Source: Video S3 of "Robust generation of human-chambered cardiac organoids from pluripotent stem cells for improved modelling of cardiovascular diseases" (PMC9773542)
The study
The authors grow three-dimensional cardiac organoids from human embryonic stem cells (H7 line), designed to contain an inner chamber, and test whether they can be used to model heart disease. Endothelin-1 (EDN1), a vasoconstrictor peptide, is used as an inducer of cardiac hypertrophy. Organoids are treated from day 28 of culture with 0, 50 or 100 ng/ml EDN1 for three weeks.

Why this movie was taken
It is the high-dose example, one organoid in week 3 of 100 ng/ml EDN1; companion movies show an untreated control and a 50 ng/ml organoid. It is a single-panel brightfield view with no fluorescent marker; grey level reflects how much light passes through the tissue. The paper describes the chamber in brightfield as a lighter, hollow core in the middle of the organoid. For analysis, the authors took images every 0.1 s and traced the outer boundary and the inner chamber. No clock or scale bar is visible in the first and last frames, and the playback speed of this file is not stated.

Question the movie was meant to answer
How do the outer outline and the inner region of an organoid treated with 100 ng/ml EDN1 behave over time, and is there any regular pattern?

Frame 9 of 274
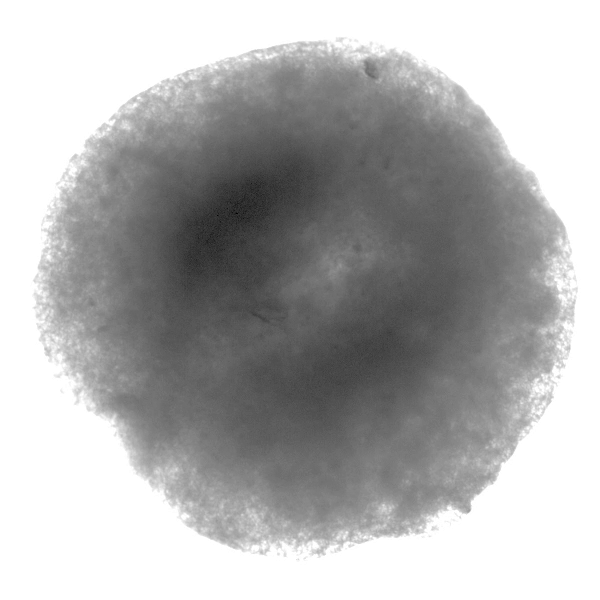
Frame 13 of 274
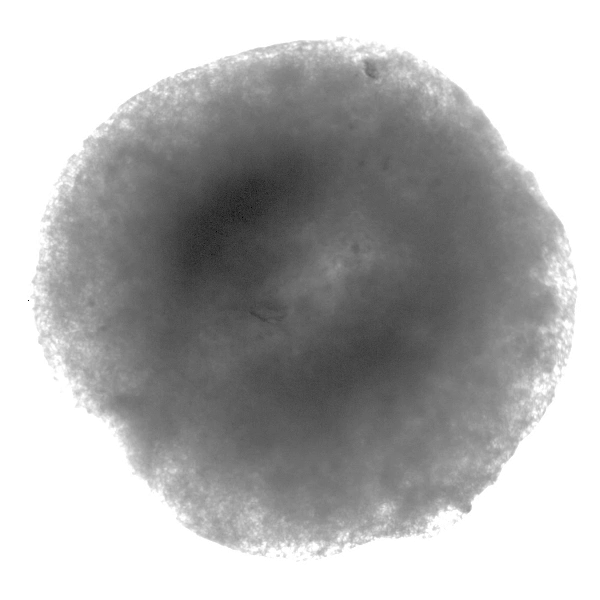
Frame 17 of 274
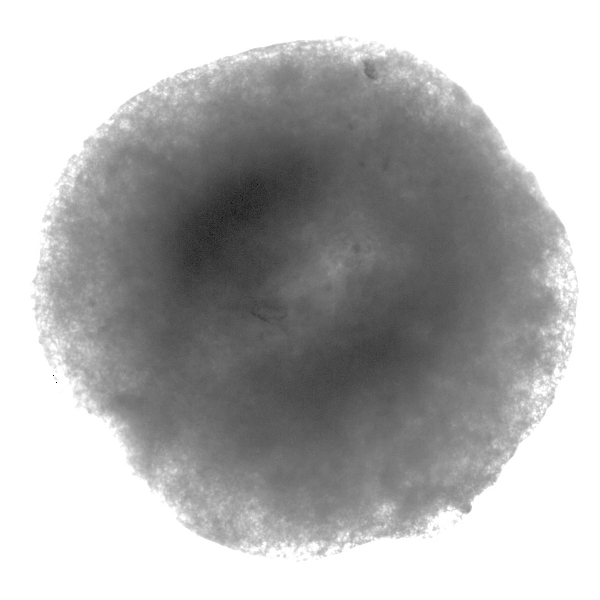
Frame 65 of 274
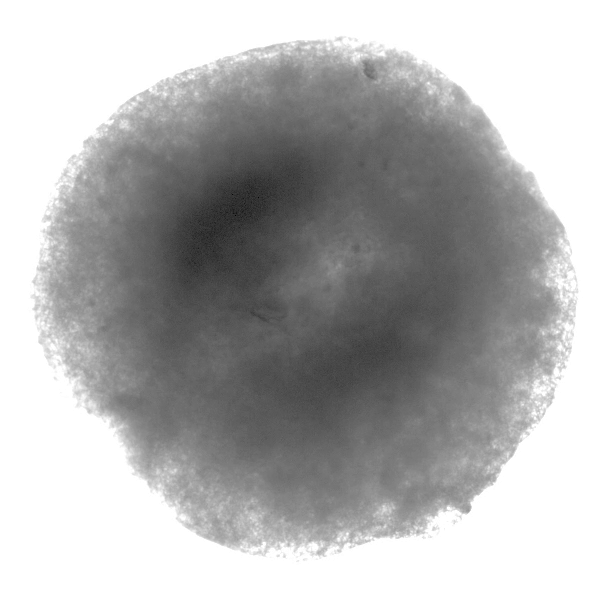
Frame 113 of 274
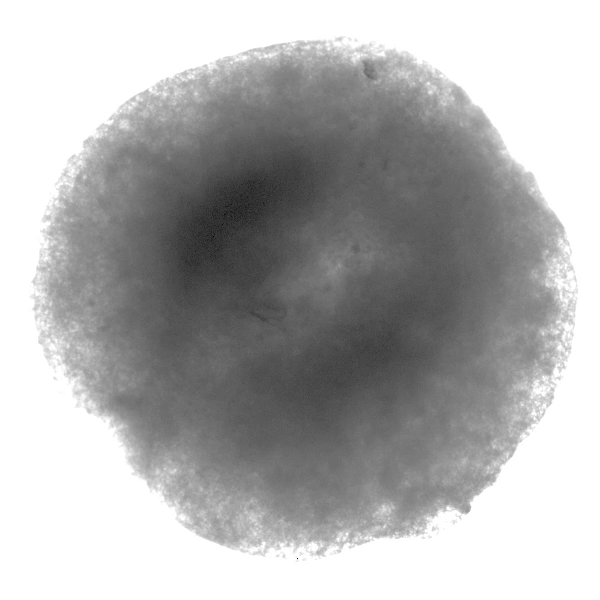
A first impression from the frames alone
Each beat seems to slide or tilt the rim tissue as well as pull it inward. On the kymograph, which runs almost radially through the rim, the dark patch fades for a few frames at every beat and then returns at nearly the same depth. The outer edge shifts far less than the patch changes. Purely radial shortening would move the patch along the line rather than make it fade. The landmark therefore probably moves sideways along the rim, or tilts out of focus. Inference: the muscle may be arranged obliquely and give a small shear or twist, as helical fibres do in real ventricles, but rocking on the dish could look similar. Area and outline traces like the authors' would miss tangential motion.

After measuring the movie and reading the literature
Lab-grown heart ball contracts unevenly, sliding its rim
In all three heart organoids filmed in brightfield (one per dose), rim tissue slides sideways as well as inward at each beat; in the high-dose one the sliding looks like uneven squeezing, and a heart-like wringing twist is not established.

The decisive tests for the cause (a second focal plane, fibre orientation, calcium in the same organoid) cannot be run on these files. What can be measured is the motion, and the first reader was right that rim tissue slides sideways, though not as suggested.

Over 16 of the 17 beats, the dark rim spot moves about 1.5 px along the rim and 1.3 px outward, not inward. The sideways shift alone accounts for half of the local pixel change and both components for 56%; the rest is unexplained. The spot keeps its contrast and sharpness, so simple defocus is not the reason it fades.

More than 1,200 patches give a repeatable field. The whole organoid shifts about half a pixel and turns 0.14°. With both removed, rim tangential motion is still 0.83 px rms, two thirds of the radial value, with beat-to-beat correlation 0.91. Synthetic radial contraction produces only 0.07 px.

On the left the sliding is nearly all rigid motion. What remains lies at the top and right, where tissue from both sides converges on the upper-right sector. By arithmetic this is about 0.7% shortening along that arc, against 0.42% for the whole organoid. The core deforms directionally and the right rim relaxes about one frame late. Uneven shortening fits best, but which patches are active is inferred. Against it, uniform shear adds only 9% in the outer rim, that sector's outward motion also suits tilt, and border strain values can be biased by the white background, as the control shows.

A wringing twist is not established. The rim turns 0.126° more than the core in this organoid, but neighbouring patches turn both ways, and the other two organoids are too uncertain to confirm or exclude it.

Sideways motion appears in 3 of 3 brightfield organoids at similar size, about 0.35% of radius. Inward motion differs: 97% of rim points in the control, 82% at 100 ng/ml, 65% at 50 ng/ml. That is not dose-ordered, with one organoid each, so no EDN1 effect is claimed.

The paper reduces these videos to areas, wall thickness and intervals, with no regional or tangential motion. Fig. 5B beat intervals do not match this file at 0.1 s per frame, so frames are quoted.

Uneven and rotational motion is already described in cardiac microbundles, twist in engineered tissue, and depth-dependent contraction in clusters. What is new is only the setting. The practical caution is that outline areas do not register this sliding.

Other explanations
1. Rigid shift or rotation only. For: 0.14° and 0.46 px are real, and explain most of the clockwise motion on the left. Against: 0.83 px rms survives removal with opposite signs in different sectors. As sole cause <5%; as a contributor, shown.
2. Tilt or roll out of plane. For: one plane; outward upper-right rim; 44% of the spot change unexplained. Against: no loss of contrast or sharpness at the one spot tested. As main cause about 25%; untested.
3. Helical, ventricle-like twist. For: rim turns 0.126° more than core, bootstrap excludes zero. Against: patches turn both ways; the other two organoids are unresolved (-0.004°, -0.112 to 0.125; 0.066°, -0.069 to 0.178), and those intervals reach or include values near 0.126°, so they neither repeat it nor rule it out; uneven shortening could leave the same remainder; no fibre data. About 5%.
4. Purely radial motion or tracking bias. Synthetic radial contraction gives 0.07 px against 0.86 px. About 1%; local edge bias remains possible.
5. EDN1 effect. Tangential share of rim motion energy is 13% (control), 30% (100 ng/ml), 44% (50 ng/ml) and inward rim points 97%, 82%, 65%: not dose-ordered, n=1 each, and absolute tangential rms is about equal (0.34, 0.33, 0.37% of radius). Cannot tell.

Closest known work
Nearest: PMC13492994 (opened by keyword passages): full-field tracking of cardiac microbundles across 670 samples, with vortex-like, rotational and twisting higher-order components. Same: uneven, partly rotational motion in brightfield hPSC cardiac tissue. Differs: microbundles on a fibroTUG platform, no free chambered organoid, no EDN1 in the passages read. Left as new: only the setting, a radial/tangential split in three free chambered organoids.
PMC11653608 (passages): layered iPSC-cardiomyocyte tissue made to twist by imposed crossed alignment, shown with optical flow. Differs: twist engineered.
PMC10643565 (passages): displacement fields of 3D cardiomyocyte clusters in hydrogel; contraction differs with depth and angle. Shows why one plane is not enough.
PMC7033479 (passages): whole-spheroid scalar motion. PMC9054831 (passages): nothing on regional motion in the passages returned.

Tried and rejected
Defocus as the cause of fading (one spot only). Rigid motion as the whole explanation. Tracking bias (synthetic radial, twist and rigid tests), though bias at the outer border was seen in the control map. A twist shared by the three organoids. Calcium movies S4 and S6: several small organoids per field, reporter-line organoids different from those filmed here, no usable regional map. Individual specks and crease were noisy (beat sd 0.1-0.4 px), so the field fit was used. The -3% border area figure was dropped from the argument. Not run: second focal plane, fibre orientation, same-organoid calcium (no data).

